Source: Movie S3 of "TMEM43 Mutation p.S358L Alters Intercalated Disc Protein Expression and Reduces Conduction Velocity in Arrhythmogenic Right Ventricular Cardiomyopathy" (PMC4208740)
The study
The authors use HL-1 cells, a mouse atrial cardiomyocyte line that beats in culture, to ask what TMEM43 and its p.S358L mutation, which underlies a form of arrhythmogenic right ventricular cardiomyopathy, do to cell-junction proteins and electrical conduction. They compare non-transfected cells with lines stably expressing GFP-tagged wild-type or mutant human TMEM43.

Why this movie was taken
It shows a confluent monolayer of the mutant line (TMEM43-S358L); companion movies show control and wild-type-expressing cells. It appears to be optical mapping: monolayers were loaded with the voltage-sensitive dye di-4-ANEPPS and filmed with a CMOS camera at 37°C. Cultures were paced at 2.5 Hz (one cycle is 400 ms). In the matching maps a bipolar electrode lies on the right; the dark bars at the right here are probably it. Single panel: grey image with green and red pixels overlaid, presumably marking electrical activation; the colour code is not given. Frame interval and scale are not stated.

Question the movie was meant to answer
How does electrical activation spread across this monolayer during pacing, in pattern and speed?

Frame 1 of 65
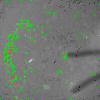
This confluent sheet of HL-1 atrial myocytes stably expresses TMEM43-S358L and works as an electrical network. In such cells, a stimulus that brings the membrane to threshold opens voltage-gated sodium channels. Current then passes through gap junctions, chiefly connexin 43, and depolarizes the next cells. Conduction speed therefore depends on both sodium current and junctional coupling. TMEM43 is a membrane protein of the inner nuclear envelope and endoplasmic reticulum, so if the mutant slows conduction it probably does so indirectly, through changes in junction proteins. Pacing at 2.5 Hz tests how fast and how evenly the sheet relays each beat.

Cells far from the electrode appear to be depolarizing now: marked pixels form a curved band bulging away from the electrode, as expected of a wave spreading outward from the paced site, though one frame cannot prove its direction. The band is ragged and thins along its flanks, which could mean uneven coupling or only weak dye signal; the isolated pixels elsewhere are probably noise. A small cluster also marks the upper electrode tip, probably the next stimulus capturing local cells, or a stimulus artefact. If it is capture, the previous wave is still crossing the sheet nearly one 400 ms cycle after it began.

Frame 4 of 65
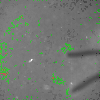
Cells near the electrode are now firing a new beat while the previous one leaves the field. The old front has moved outward, away from the electrode, to the far edge, which confirms the direction that frame 1 only suggested. Each row of myocytes is passing depolarizing current to resting neighbours ahead, while cells behind are probably refractory, keeping the wave one-way.

The marked cluster at the upper electrode tip has persisted, enlarged and shifted outward over the tip. A stimulus artefact should be brief and fixed, so local capture is now the better reading. A second patch, faint at frame 1, has strengthened nearer the lower electrode. The two are probably pieces of one expanding front, although the gap between them could reflect poor coupling, weak signal or separate sites of capture.

Two waves now share the sheet, so cells at the paced site have recovered excitability before the earlier beat has finished crossing. Without scale or frame interval, this gives no absolute speed.

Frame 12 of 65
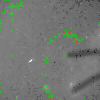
The new beat is now spreading through the myocytes as one expanding front. The two patches near the electrodes have moved outward and become parts of a broken arc, which favours a shared wave over separate sites of capture. The front has curved over the upper electrode and advanced away from both tips by roughly similar distances, so conduction looks fairly even in all directions here. Gaps in the arc change position as it advances, which argues for weak signal or patchy detection rather than fixed uncoupled regions, though small local delays remain possible.

Cells just behind the arc lose their marks quickly, so the overlay probably reports the rapid upstroke, driven by sodium current, rather than the whole action potential. These cells are likely still depolarized or refractory.

The previous beat is now reaching mainly the far upper corner, the end of a longer path. If every stimulus captures, that crossing has taken more than one 400 ms cycle, yet propagation has not failed across the sheet.

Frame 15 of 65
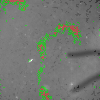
The new beat has consolidated into a nearly continuous front, and each row of myocytes is still bringing the next to threshold. Gaps in the arc between and beyond the electrode tips have mostly filled as it moved outward, so those cells are coupled and excitable, which strengthens the weak-signal reading over fixed block. The stretch facing the space between the electrodes stays thin and slightly indented, perhaps from a small local delay.

More cells in the core of the band now carry the second mark. If it denotes a steeper or larger voltage change, they are firing stronger upstrokes. As a front flattens, each active cell has fewer resting neighbours to charge, which could contribute, but so could better dye signal there.

The flank above the upper electrode has hardly advanced back along the shaft, so my "even in all directions" was too broad: slow conduction or poor signal could explain this. The previous beat is now largely confined to the far upper corner.

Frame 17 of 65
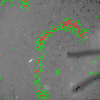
The new beat is still being relayed outward, and the myocytes now fire along an almost unbroken front. The cells linking the upper crest to the leading edge showed only a thin first mark; they now carry the second mark in their core, and the weak stretch facing the space between the electrodes has filled in and kept pace. Any delay there was therefore small or transient, which argues further against fixed block.

The flank above the upper electrode has also moved outward and back along the shaft side, at least as far as the leading edge has moved. Frame 15's suggestion of slow conduction there is now weaker, although cells next to the shaft remain unmarked.

The previous beat has left most of the field, but its surviving end has not simply faded in the far corner: it has begun to slide along the upper border toward the electrode side, recruiting late-activating cells. Between the electrodes, behind the new front, a small compact patch has grown. It could be noise or the first sign of the next stimulus; only later outward spread would show capture.

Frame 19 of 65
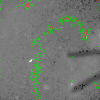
The myocytes are still relaying the new beat outward, but their detected upstroke has weakened along much of the front. The crest above the upper electrode and the flank beside it have moved on modestly, while the second mark has thinned and gaps have reopened between the crest and the leading edge. Because that stretch was continuous just before, fluctuating detection is likelier than fixed uncoupling, though slower upstrokes are possible. The front is no more curved than before, so flattening alone does not explain the second mark, as I suggested at frame 15.

Cells roughly level with the upper electrode tip have hardly advanced, leaving a shallow indentation; frame 17's "kept pace" was too generous, and a small local delay is again plausible.

The patch between the electrodes has vanished without spreading, so it was not a captured beat. It stayed compact for three frames, so a brief local response or an artefact is at least as likely as noise. A new cluster lies beyond the lower shaft: perhaps the wave's rear flank, or noise. The old beat's compact end keeps sliding along the upper border toward the electrode side.

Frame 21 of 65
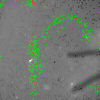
The myocytes that lagged level with the upper electrode tip have now fired. The shallow indentation there has filled and many of those cells carry the second mark, so the delay was brief and coupling across that stretch is intact. The stretch joining the leading edge to the crest is thin but nearly rejoined, while the part nearest the lower border has become patchier. Detection is weak in different places from moment to moment, which again points to marginal dye signal rather than fixed block.

The cluster beyond the lower shaft has persisted and broadened, so noise is now unlikely. These cells are probably part of the wave's rear flank, although its spread toward the tip is not clearly outward.

The old beat's remnant has slid along the far upper border toward the electrode side as it leaves. Its surviving end may be turning into late-activating cells, perhaps around a slow region, but this does not show re-entry.

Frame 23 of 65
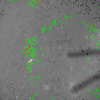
The myocytes facing away from the electrode are still passing the beat on briskly, but activation is fading or slowing along the upper shoulder and crest. The leading edge level with and above the upper electrode tip has moved clearly outward with its second mark intact, while the shoulder's few marked cells have barely moved. The crest has thinned to scattered pixels and then a gap. The sheet looks dimmer near the crest, so lost detection is likely, but weaker upstrokes or locally slowed conduction could explain the shoulder. Marks reappearing farther out would argue against block.

On the electrode side, the flank above the upper shaft has moved outward, and cells close to the shaft near the field edge now carry marks, some of them the second mark. Excitation is therefore probably also spreading back along the electrode. The cluster beyond the lower shaft has thinned while shifting away from it, supporting its reading as the opposite rear flank. The old beat's end is still visible and keeps sliding along the upper border toward the electrode side.

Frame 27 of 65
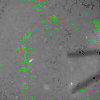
The myocytes facing away from the electrode keep passing the beat outward. The whole leading edge has moved into cells that were at rest, and its lower stretch, sparse at frame 23, has also advanced. Marks there come and go between neighbouring moments while the front keeps moving, so weak detection remains likelier than failed coupling.

Marks have reappeared farther out along the upper shoulder, some with the second mark, so conduction there was not blocked; it still trails the leading edge. The crest remains nearly unmarked, so slow conduction and lost signal cannot be separated. The flank above the upper shaft continues outward.

The old beat's end now reaches inward from the upper border while still drifting toward the electrode side. These cells are probably activating late, on a curving path. If so, their refractoriness could soon hinder the new shoulder, but no complete circuit is visible. The marks beyond the lower shaft have travelled together toward the lower border and the tip side, so this is more likely a small front that entered from outside the view or from beneath the shaft than an outgoing rear flank.

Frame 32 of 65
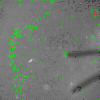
The sheet seems to be starting its next paced beat while the previous one is still crossing. Cells at the upper electrode tip have just become marked, some with the second mark, and a fainter patch lies ahead of the gap between the electrodes. This resembles frame 1, which suggests regular capture, although the far front is still slightly short of where it stood then. If every stimulus captures, one 400 ms cycle is therefore a little over 31 frames, about 12 to 13 ms per frame, but the tip cluster is brand new and must spread to confirm it.

The leading edge has advanced and filled in down to the lower border, so frame 27's sparse lower stretch was not blocked. Away from the electrodes it is gaining more ground per frame than it did when facing the space between them. Near the upper border, the old beat's end met the shoulder's marks, merged with them in a broad patch, and then thinned to a chain linking the leading edge to that border. Each wave probably ran into cells the other had made refractory, but marks remain at the border, so the old activity is not shown to be extinguished. The flank above the upper shaft has moved toward its corner with stronger second marks. The small front beyond the lower shaft has largely disappeared at the lower border.

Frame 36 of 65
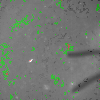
The sheet has captured its next paced beat. Cells at the upper electrode tip stayed marked and now fire over and beyond it, some with the second mark, while the faint patch ahead of the lower tip has become a band moving outward. This broken arc closely resembles frame 4, so the beats appear to follow a similar path and a cycle of about 32 frames gains support.

The previous front has split. Its leading edge is leaving the field, while the shoulder advances later toward the far upper corner, with a widening unmarked stretch between them. Because the front was nearly continuous there moments ago, lost signal is likelier than block. The flank above the upper shaft is leaving through its corner.

The chain linking the front to the upper border has broken up, but activity at the border survived: after fading briefly, it is again moving toward the electrode side, at about the place its earlier drift predicts. The older beat's end therefore probably outlived the encounter, although no complete circuit is visible.

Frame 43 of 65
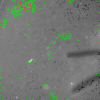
The myocytes are relaying the next beat outward while the previous beat finishes in the far upper corner. From the upper electrode tip, the new front has opened into an arc that crests over the tip and curves down its outer side, while the lower band nears the lower border. Cells joining these parts remain unmarked, as in frame 12's broken arc, so weak detection or a small local delay may recur here; whether this stretch fills in will test that. The close match to frame 11, 32 frames earlier, supports a cycle of 32 to 33 frames and a similar path each beat.

The old shoulder has covered roughly as much ground as the new front, gaining strong second marks. Its cells are therefore excitable, and their late firing probably reflects a longer path or earlier delay. The old leading edge's surviving end is moving along the far border toward the same corner, so frame 36's widening gap is now narrowing. The older activity on the upper border is shrinking but keeps its course toward the electrode side, at about the speed of an ordinary front here, which favours one travelling wave; no re-entry is visible.

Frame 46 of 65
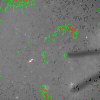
The myocytes are carrying the new beat outward with a stronger detected upstroke, while the previous beat leaves through the far upper corner. The crest above the upper electrode and the lower band have both advanced and now carry the second mark in their core. Lower thresholds may simply be crossed more easily there, but faster or more synchronous sodium-driven upstrokes would look the same.

Cells between the upper arc and lower band stay mostly unmarked, much as they were at frame 14, one cycle earlier. Both sides keep pace and neither curls visibly into the gap, so lost detection remains likelier than block, and the recurrence points to a stable local property of these cells.

The old shoulder and leading edge have joined into one arc, consistent with frame 36's split not being lasting block. The older activity on the upper border has gone from view, and nothing has come back from it so far. A tiny cluster at the upper electrode tip comes too early for the next captured beat and has not spread; it is compact and already two frames old, so a weak local response or an artefact is as likely as noise.

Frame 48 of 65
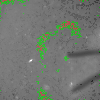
The myocytes joining the upper arc to the outward-facing front have now fired, so excitation runs almost unbroken from the crest over the upper electrode to the leading edge. That stretch was sparse at frame 46 and now carries the second mark in places, which shows that its cells are excitable and coupled and argues against block there. Below it, facing the space between the electrodes, only scattered marks reach the lower band. At frame 16, one cycle earlier, this part had filled, so detection or local timing varies from beat to beat. The crest, its electrode-side flank and the leading edge have all advanced by similar distances.

The previous beat is shrinking into the far upper corner. Marks have just appeared on the upper border toward the electrode side, about where the older beat's sliding end should be if it kept its course outside the view; that makes it the likeliest source, although the hidden stretch is unseen. The tiny cluster at the upper electrode tip has persisted for about four frames without spreading, so random noise is unlikely. It falls about half a cycle after the last capture; a weak local response, a repolarization signal or an electrode artefact is possible, but not a captured beat.

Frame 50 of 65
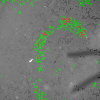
The myocytes facing the space between the electrodes have now fired: that stretch, only scattered at frame 48, briefly joined the front almost continuously to the lower band before becoming patchy again. Its cells are therefore excitable and coupled, which argues further against block. The crest and electrode-side flank have moved outward clearly, but the leading edge level with the upper tip has moved little. A gap has also reopened between crest and leading edge. Both features appeared by frame 19, about one cycle earlier, so they are probably local properties, such as slower conduction or weaker dye signal, rather than random flicker.

The previous beat is fading in the far corner, its last marks scattering along the upper border; unlike the beat before, it shows no compact end running toward the electrode side. Farther along, the new border marks have grown inward, so excitation is entering from outside the view, probably carried by the older beat's end. Re-entry is not shown. The tip cluster has vanished without spreading, so it was not capture, but a small patch between the electrodes has returned at the same place and phase as at frame 17. That recurrence makes noise unlikely.

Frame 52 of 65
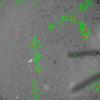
The myocytes facing away from the electrode are relaying the beat again: the leading edge roughly level with the upper tip, which hardly moved by frame 50, has advanced, so that delay was brief, as at frame 21. The shoulder between leading edge and crest has stayed almost in place. It gained marks, including second marks, before thinning to a small cluster, so its cells can be detected while lagging. Because the shoulder also trailed at frame 23, about one cycle earlier, locally slow conduction now looks likelier than lost signal alone, although the new gap beside it could still be poor detection.

Beyond the lower shaft, marked cells have multiplied and gained the second mark at the same cycle phase as in frames 19–21, and they are again moving away from the shaft. This recurrence makes noise unlikely and suggests a small front that enters late from outside the view or from beneath the shaft on each beat. Marks from the upper border have grown inward toward the advancing crest; they probably show late activation, and collision may follow, but no re-entrant circuit is visible.

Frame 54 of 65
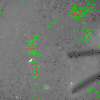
Two waves of excitation have met in the upper part of the sheet. Cells activated from the upper border kept recruiting neighbours inward until they joined the paced crest, and the meeting zone filled with second marks. Colliding fronts leave few resting cells to draw current away, so upstrokes there can steepen; in computer models of excitable sheets, collisions raise upstroke velocity and local conduction speed (PMC6062105). The crest has since thinned on either side, as expected if each wave ran into cells the other had made refractory. The merged patch is still broad and reaches away from the electrode side, so extinction is not yet shown.

At frame 22, one cycle earlier, the crest faded without this encounter, so the border activity is arriving differently this beat. Its likeliest source is the older beat's end, last seen sliding along this border near frame 43, but the path between lies outside the view and no complete circuit is visible.

The lagging shoulder has shifted slightly outward, which supports slow conduction over block. The leading edge level with the upper tip advances with more second marks, while the stretch near the lower border is sparse again, as at frame 23.

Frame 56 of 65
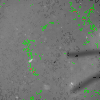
The colliding waves now seem to be cancelling each other where they met. The merged patch near the upper border stayed broad for a moment, then broke into scattered marks with a sparse centre and few second marks, as expected once cells on both sides are refractory. A limb survives on each side. The one facing away from the electrode has not gained ground yet; the other joins the paced flank, which is still moving outward. No circuit is visible.

The lagging shoulder has now clearly advanced, with its outer cells firing farther from the electrode. This supports slow conduction rather than block and recalls its advance between frames 23 and 27, about one cycle earlier. The leading edge briefly became continuous through its weak middle stretch, then thinned as it moved on, so those cells are excitable and coupled. Its loss of second marks could reflect slower upstrokes or weaker detection.

Marks beyond the lower shaft have lost their second mark while travelling toward the lower border and the tip side, the same course as one cycle earlier. A small late front from outside the view or from beneath the shaft explains this better than an outgoing rear flank.

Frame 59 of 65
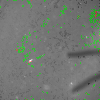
The paced beat is outlasting the collision: the myocytes carry it outward on both sides of the meeting zone. The scattered centre has nearly emptied, as expected of refractory cells, and the surviving excitation has separated. On the electrode side, the flank has tightened into a dense patch with second marks and is moving toward the upper corner, while sparser marks follow along the upper shaft.

The limb facing away from the electrode faded to a few marks, then reappeared farther out, so the waves cancelled only where they met. Its marks now line up loosely with the shoulder and leading edge, probably as one broken front. The shoulder itself has moved little, which still fits slow conduction, while the leading edge has advanced clearly.

Marks along the upper border ahead of the shoulder recall the late activity at frame 27, about one cycle earlier, though they could be noise. The small front beyond the lower shaft has thinned as it reaches the lower border, and no circuit is visible.

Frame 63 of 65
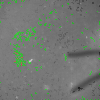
The sheet is probably starting its next paced beat while the last one is still crossing. A few cells at the upper electrode tip have become marked and increased slightly, about 31 frames after frame 32's onset. That fits regular pacing, but only spread would prove capture.

Far from the electrode, the leading edge was reduced to scattered marks, then abruptly filled into a thick, curved band with second marks. Those myocytes were therefore excitable and coupled. Since then it has gained little ground, so the recovery probably reflects better detection or more synchronous upstrokes, perhaps with some local slowing. The stretch toward the lower border remains almost unmarked, although it had filled by frame 32, so this differs between beats.

The shoulder formed a thin chain and has edged outward before breaking up again, still consistent with slow conduction. The dense electrode-side flank has left through its corner, with no return into the sheet.

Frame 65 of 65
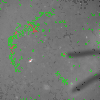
The sheet is probably starting its third recorded paced beat while the previous one is still crossing. The marks at the upper electrode tip vanished briefly, so frame 63 alone did not show capture, but they have returned with a second mark. A short band has also grown ahead of the lower tip. Both match the cycle phase of frames 1 and 33, just after capture, although outward spread of this beat is not yet shown.

Far from the electrode, the myocytes have joined into one arc from the leading edge through the lagging shoulder toward the upper border. The leading edge has advanced clearly, so any slowing at frame 63 was brief, and the shoulder's new second marks confirm that its late cells are excitable and coupled. The front toward the lower border remains undetected.

Overall, this mutant sheet conducts repeatedly but unevenly, each beat needing slightly more than one pacing cycle to cross. One older wave's end appears to have outlasted a full cycle along the upper border before meeting the next paced crest, but no complete or sustained re-entrant circuit is visible. Whether TMEM43-S358L slows conduction needs the scale and companion movies.

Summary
This mutant myocyte sheet relays each paced beat from cell to cell. In cardiac tissue, sodium current drives each cell's upstroke and gap junctions carry current to the next cell; in HL-1 clones, gap-junction coupling was the main determinant of conduction speed (PMC3938655). Neither was measured here. The pattern repeats every 32–33 frames. If every stimulus captures, that is one 400 ms cycle, about 12 ms per frame and roughly 0.8 s in all.

At frame 1 an earlier wave is far from the electrode as a new beat starts. That beat opens into a broken arc (frame 12), becomes nearly continuous (frame 17), is nearly halfway across at frame 19 and reaches the far border around frame 37 (about 450 ms). The next beat starts near frame 32 and follows a similar path. Meanwhile the older wave's end slides along the upper border toward the electrode side (frames 14–43). Activity enters from that border near frame 48 and meets the new crest at frame 53, yet the paced beat crosses most of the field by frame 65, when a third beat appears to start.

Gaps usually refill, so lasting block is unlikely. Marks probably report upstrokes, but weak detection limits fine detail.

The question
Activation spreads outward from the electrode as a ragged, curved front, and each beat takes slightly more than one pacing cycle to cross the field, so two waves often share the sheet. The outward-facing edge moves about 1.7% of the field width per frame. Where it faces the space between the electrodes it is slower at first (about 1.2%) and faster farther out (about 2.4%), in both beats; level with the upper tip its speed is nearly constant. Convex fronts conduct more slowly (PMC3817246), but local tissue properties could also explain this. An upper shoulder lags. No complete or sustained re-entry is visible.

Absolute speed cannot be stated without scale and frame interval. In the wild-type movie a front crosses at about 7% of the field per frame and waves repeat every 16 frames. At equal magnification, the mutant front is about half as fast if both sheets follow every 2.5 Hz stimulus, or about a quarter as fast if the frame intervals are equal. The control movie shows one beat, which cannot set its clock. These are single sheets, and nothing here shows the molecular cause.

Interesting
1. The older wave's end runs along the upper border at the speed of an ordinary front, leaves view near frame 45, and activity enters where it should be three frames later. It is probably one returning wave that outlives a full cycle; the second beat shows no such end. Confidence is high for the slide and moderate for one wave. Test: map a wider field and stop pacing to see whether activity persists.

2. The shoulder beside the upper crest lags in successive beats (frames 23 and 52) but later fires (frame 65). Locally slow conduction is likely; its cause is unknown. Confidence is moderate. Test: pace from other sites, then stain the same region for connexin 43 and sodium channels.

3. Small non-spreading marks appear near the capture sites about half a cycle after capture (between the electrodes at frames 17 and 50, at the upper tip at frame 48). With wild-type waves repeating every 16 frames, stimuli might come twice as often as this sheet responds, so every second one fails; a repolarization signal or artefact is also possible. If so, the times above double. Confidence is low. Test: record the stimulus trace beside the optical signal.

